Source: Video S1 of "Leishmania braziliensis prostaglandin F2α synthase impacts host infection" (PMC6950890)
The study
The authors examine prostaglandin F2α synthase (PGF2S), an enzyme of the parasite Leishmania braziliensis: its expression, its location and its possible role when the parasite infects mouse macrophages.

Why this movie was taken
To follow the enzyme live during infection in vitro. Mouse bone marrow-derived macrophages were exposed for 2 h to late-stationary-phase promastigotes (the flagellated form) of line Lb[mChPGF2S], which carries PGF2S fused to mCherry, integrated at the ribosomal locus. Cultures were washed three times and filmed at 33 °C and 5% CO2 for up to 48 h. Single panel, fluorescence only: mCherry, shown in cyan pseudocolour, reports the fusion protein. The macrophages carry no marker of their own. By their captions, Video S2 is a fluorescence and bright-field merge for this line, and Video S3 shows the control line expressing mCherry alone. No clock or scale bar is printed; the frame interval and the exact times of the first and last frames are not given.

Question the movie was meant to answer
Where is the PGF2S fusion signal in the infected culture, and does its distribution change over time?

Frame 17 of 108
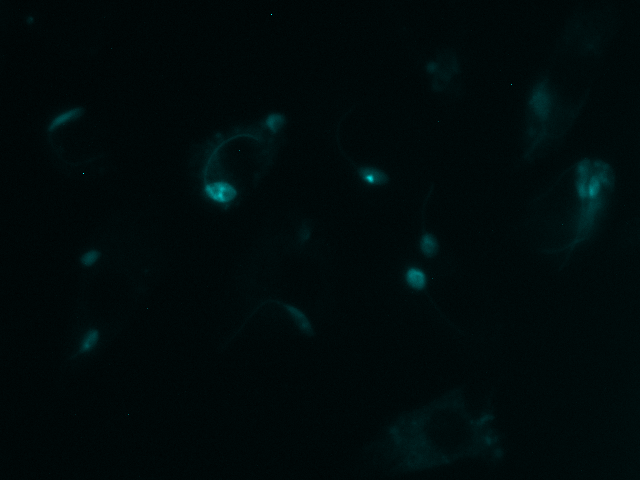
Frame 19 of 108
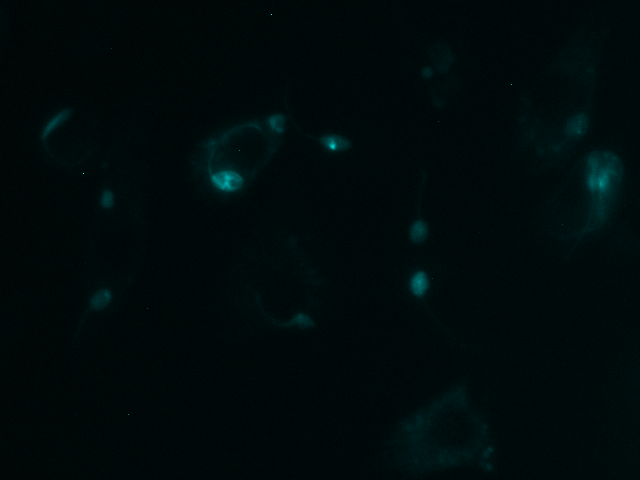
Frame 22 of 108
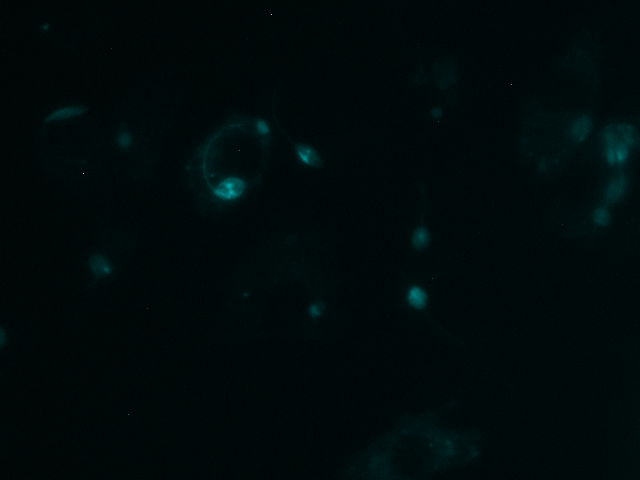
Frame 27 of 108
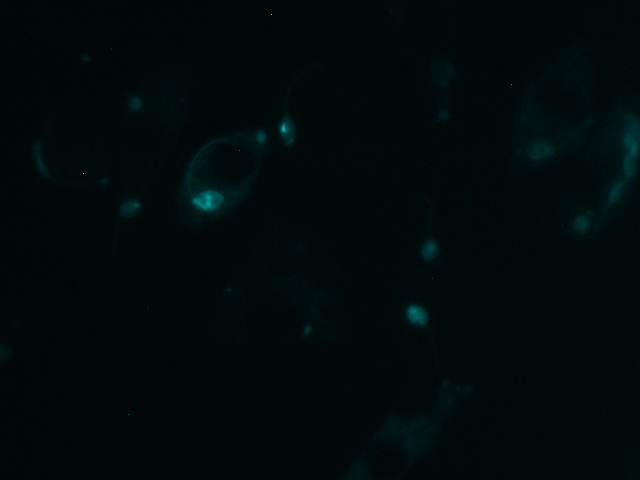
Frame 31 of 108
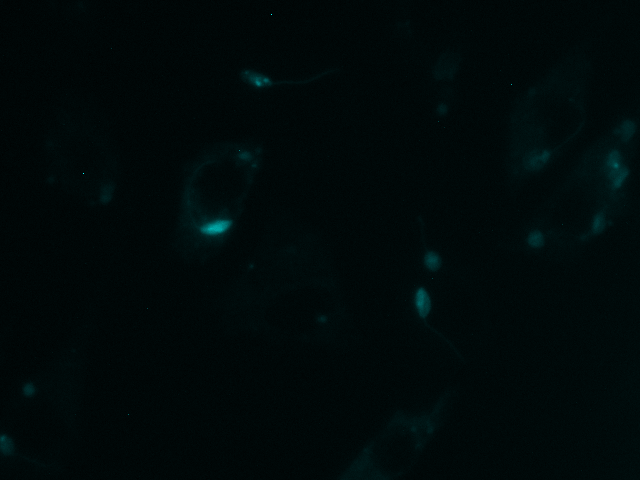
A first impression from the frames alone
The dark host nucleus limits what the cytoplasmic signal can be. Seen: in several hosts the glow fills the cytoplasm but leaves the nucleus dark for tens of frames. Established: free mCherry (about 27 kDa) in cytosol normally diffuses into the nucleus, while proteins above roughly 40-60 kDa enter slowly. Inference: the signal is unlikely to be mainly free mCherry loose in host cytosol. It is more likely held in fine vesicles or lysosomes, or in a larger species such as intact fusion. Granularity in some hosts favours vesicles. This narrows the options the notes left open, but does not show that the fusion is intact.

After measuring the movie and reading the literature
Parasite glow stays out of host cell nucleus
In one well-focused infected macrophage, the glow from a tagged parasite enzyme builds up in the cell body while the nucleus stays almost black for about 21 hours, which argues against a small freely drifting protein; but faint cells in the control film also have dark nuclei, so a dark nucleus alone does not tell us what is glowing or where it is held.

What is missing comes first: no compartment marker, FRAP, host-fraction blot or uninfected control exists in these files, so where the signal is held and in what form are untested.

What is seen is clear in one cell. A parasite in the central macrophage fades while the host cell body brightens; the share of signal outside parasites rises from about a fifth to nine tenths. The dark hole is the nucleus, shown by the registered bright-field movie. From frame 34 to 105 the nuclear/cytoplasmic ratio is 0.00-0.10 in 12 of 12 frames. Matching Fig. 4's stamps gives about 18 min per frame, so about 21 h.

How general is it? The nucleus is dimmer than cytoplasm in 7 of 7 strongly glowing hosts, but near black in only 2: this one and a granular host in the high-load movie. The other five give 0.21-0.74, and the central host itself gave 0.28-0.47 earlier, when round and full of bright parasites. Blur can explain these; so can some soluble signal.

The pattern is not absent from the control. Three of three mCherry-alone macrophages measured, one without visible parasite, glow faintly with dark nuclei, as do two faint cells in the main movie. So the first reader's refutation test is met for pattern, not for level: calibrated on shared hot pixels, control cytoplasm is about ten times dimmer than the central host, if illumination was equal.

For the two near-black hosts, mainly free mCherry loose in cytosol is unlikely, as the first reader inferred. A soluble unbound 61 kDa fusion is also strained, because pores lack a sharp cut-off and ~50 kDa proteins cross measurably, though no rate was measured here. The reader's supporting point, granularity, does not hold up: the grain is real, but is not consistently bright-skewed and weakly follows phase texture, as cytosol around organelles would. Membrane-held signal remains my leading reading at about even odds; mCherry clipped inside lysosomes would look the same.

The paper reports cytoplasmic signal, calls the control negative and leaves the route unknown. Fig. 5a shows the dark centre and the graphical abstract draws an empty nucleus, without argument. The nearest published case is LdVash in host vesicles; GP63 and lipophosphoglycan also travel in host vesicles. What is new is a measured ratio and a caution about the control, not a mechanism.

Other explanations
1. Soluble intact 61 kDa fusion, slowed at pores or tied to a large partner: 30%. For: 61 kDa band in parasites; grain weakly follows phase texture, as cytosol around organelles would; smooth S5 hosts 0.25-0.56. Against: 21 h near zero. No rate was measured in these macrophages.
2. Host autofluorescence, which also spares nuclei: about 10% for the bright host, about 70% for faint cells. For: 3 of 3 control cells, one without visible parasite in late frames, have dark nuclei (ratios 0.06 and 0.39 for one cell in two frames, -0.11, 0.01); 2 of 2 faint main-movie macrophages have ring 1.0-1.6 against nucleus 0.2-0.8. Against: using hot pixels common to the movies as gain ruler (n=92; S3 shown 2.4 times and S5 1.6 times the main movie), control cytoplasm is 0.8-1.1 main-movie counts versus 7.5-11.7, about 10-fold, assuming equal lamp power and temperature. Faint control glow could also be leaked mCherry.
3. Mainly free mCherry loose in cytosol: 5% for the 2 near-black hosts. Expected ratio near 1 (established knowledge). Free mCherry trapped in lysosomes is NOT excluded: clipping from a lysosomal fusion is known (PMC3931630). For the other 5 hosts a part that is soluble cannot be excluded.
4. Display or black-level artefact: under 5%. Main-movie background of 8-9 counts is not clipped. S3 background near 2 is close to the floor, so its ratios are less secure.
5. The hole is a vacuole: excluded by phase in the central host.

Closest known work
Nearest: PMC7652379 (opened). L. donovani LdVash-mNeonGreen is limited to parasites at 24 h, then dispersed in vesicular structures in host cells at 48-96 h, also in neighbours. Same: tagged parasite protein spreading late in host cells. Differs: species, protein; no nuclear ratio in passages read.
PMC6950890 (source, opened): same movies; nucleus visible, and drawn empty, but not discussed.
PMC6687203 (opened): GP63 and lipophosphoglycan leave the vacuole into ER/ERGIC vesicles, also with L. braziliensis. Differs: surface molecules, immunofluorescence, within minutes to hours.
PMC4380401 (opened): GP63 reaches the host nuclear area and degrades nucleoporins; opposite nuclear outcome.
PMC3931630 (opened): mCherry released from a lysosomal fusion; caveat. PMC9437005 (opened): no sharp pore size limit. PMC10624656 (abstract only): lysosomal autofluorescence in microglia.
Left as new: only the measured near-zero nuclear ratio over about 21 h for this fusion, and the faint dark-nucleus glow in the control line.

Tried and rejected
First nuclear circles at frames 49, 56 and 71 were misplaced and gave 0.36-0.64; re-centred on phase nuclei they gave 0.00-0.10. Raw brightness comparison between movies rejected because display gains differ; shared hot pixels used instead. Grain as evidence for vesicles was tested and dropped: not bright-skewed in several frames and weakly following phase texture. Grain differences between hosts rejected as biology because several are out of focus. Lower-right cell after frame 49 rejected: no readable nucleus. Literature searches returned no nuclear-exclusion analysis of this protein.

